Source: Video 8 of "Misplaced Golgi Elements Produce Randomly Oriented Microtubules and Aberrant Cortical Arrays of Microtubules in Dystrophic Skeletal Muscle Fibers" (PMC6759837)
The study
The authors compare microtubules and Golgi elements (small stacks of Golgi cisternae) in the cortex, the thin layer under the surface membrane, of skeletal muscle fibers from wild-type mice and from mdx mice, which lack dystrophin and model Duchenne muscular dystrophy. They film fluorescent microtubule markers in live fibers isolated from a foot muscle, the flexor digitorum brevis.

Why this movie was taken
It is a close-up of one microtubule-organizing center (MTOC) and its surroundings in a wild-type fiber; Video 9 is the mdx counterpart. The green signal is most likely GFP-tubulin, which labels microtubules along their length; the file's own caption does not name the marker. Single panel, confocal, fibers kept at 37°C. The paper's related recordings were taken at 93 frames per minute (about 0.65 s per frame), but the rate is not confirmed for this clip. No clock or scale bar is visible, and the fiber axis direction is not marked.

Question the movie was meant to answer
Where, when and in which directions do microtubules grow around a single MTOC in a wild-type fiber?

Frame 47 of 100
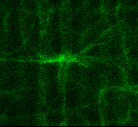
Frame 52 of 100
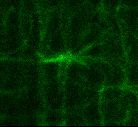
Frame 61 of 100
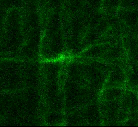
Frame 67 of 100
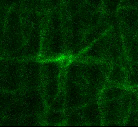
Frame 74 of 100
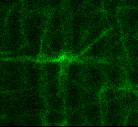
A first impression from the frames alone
A crossing acts as pause site, shrinkage stop and starting point for a second growth episode. Seen: the incoming microtubule waits near the corner up to about frame 52, grows past it from about 55, and draws back to a stub there at 70-72. In frames 89-91 a strand again projects past the corner along nearly the same path and is still there at frame 100. This second excursion is not in the notes or summary. Established: tubulin islands, lattice damage and crossings can promote rescue in other systems. Inference: the crossing, or something docked at it, may stop shrinkage and allow regrowth. A standing polymer refocusing or a second polymer on the same track is also possible.

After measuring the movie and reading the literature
Microtubule track twice extends past one crossing
In one mouse muscle fiber a microtubule track twice grew past a crossing with another microtubule, but the first extension drew back to or slightly below the crossing rather than leaving a stub beyond it, and more than one filament may share the track, so the movie does not show that the crossing controls shrinkage or regrowth.

The test that would decide this claim, whether rescues prefer crossings, could not be run: there is 1 track with 1 regrowth here, and 0 of 3 other movies gave an event that could be scored. The one part that could be tested, a lasting stub where shrinkage stops, came out against.

The cortex of a muscle fiber holds a grid of microtubules that stays in place while single filaments grow and shrink. The first reader saw one filament enter from below, wait at a crossing, grow past it, draw back to a stub, and project again, and proposed that the crossing stops shrinkage and seeds regrowth.

Most of the motion is real. A tip enters at about frame 12 and reaches the corner around 37-45. The front moves slowly just beyond the corner until about frame 56, runs out by the low 60s and withdraws from frame 69. A second front advances gradually over frames 81-90, and the strand remains to frame 100. Drift and compression refreshes do not explain it, neighbouring structures keep their contrast, and the path shifted sideways shows nothing similar.

The stub at 70-72 is a passing moment. By 77-80 signal just past the corner is near its level before the excursion, and the corner has lost more than half of its excess, recovering by 83-87. The bright end then lies about 4 pixels below the corner. Against my reading, about 40% of the corner excess persists, 4 pixels is small against the blur, and delay and restart share nearly one place. A turnaround influenced by the crossing is not excluded.

Nor is it clear that one filament did all this. The limb below the corner fades slowly but shows no clear drop at the retraction, so another filament probably stayed. The second excursion may be a rescue or a different filament on the same track. Other strands also reach and leave the corner in these frames, so its brightness is mixed.

The paper makes an ordinary reading likely: pauses average 7.8 s and growth 11.9 s, filaments grow along one another, and successive growth occurs along one line. Its projection of this clip shows the limb without comment. In heart cells pauses and rescues concentrate at Z-disks and need desmin. A site effect here would be a skeletal example of that kind. The motion is seen; cause and mechanism are untested. Scoring rescues against crossings in many fibers, with Golgi and Z-line markers, would settle it.

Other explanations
A. The crossing, or material docked at it, acts as pause and rescue site (about 20%). For: delay and restart near the corner; part of the corner signal persisted at 77-80. Against: no lasting stub (0 of 1 retractions), end about 4 px below the corner. 1 track only.

B. A second polymer makes the second excursion. This is one version of the best explanation, about half of its 65%, not an addition to it. For: limb intensity has no clear drop; a bright patch at s 20-24 in frames 75-76 could be an arriving end. Against: that patch is not a continuous diagonal.

C. Standing polymer refocusing or compression (about 5%). For: whole-frame background rises modestly at about 33-47 and 75-90, and the corner dims in parts of both. Against: stepwise advance over 81-90, other structures steady, start before frame 91.

D. A landmark other than the crossing, such as a Z-line or costamere (about 10%). For: pauses and rescues cluster at Z-disks in cardiomyocytes; muscle Golgi elements sit at microtubule intersections, which would also fit A. Against: no marker in this clip.

Complication for all: another diagonal strand touches the corner at about 79-90 and the arc from the right withdraws at about 88-95, so corner brightness mixes strands, including the recovery at 83-87.

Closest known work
Nearest: PMC9633452 (opened by keyword). In cardiomyocytes (19 cells, 228 events) pauses and rescues occur more at the Z-disk, microtubules tend to shrink to the previous Z-disk where rescue is likelier, and desmin is required. Same: pause, shrink back, regrow near a fixed place in striated muscle. Different: heart, EB3 label, Z-disk landmark, many events. Left as new: only a possible crossing-associated example in skeletal fiber, 1 track, not established.
PMC6759837 (source, opened): pauses, shrinkage and successive growth along one line; no rescue locations found.
PMC4639703 (opened by keyword): CLASP, a rescue promoter, accumulates at trans-Golgi membranes; no crossing test found.
PMC7280784 (opened by keyword; abstract): CLASP repair and GTP islands; no match for crossings.
PMC13229199 (opened by keyword): spastin-made repair islands promote rescue; no crossing analysis found.
PMC3260198 (abstract only): islands cause rescues in vitro.
PMC3812964 (Oddoux 2013, muscle) could not be opened, so an earlier report there is not excluded.

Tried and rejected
Single-step tip fits past the corner locked onto the bright corner; replaced by a noise-threshold front, which itself drops out at 63-68, 91-92 and 99-100. Matching this clip to Videos 1 and 2 for scale failed (best correlation about 0.6, no consistent location). Kymographs of 12 tracks in Videos 1-2 were too mixed to score. A diagonal arm from the main MTOC loses and regains signal within its length, but was not scored event by event, so it is no formal control.

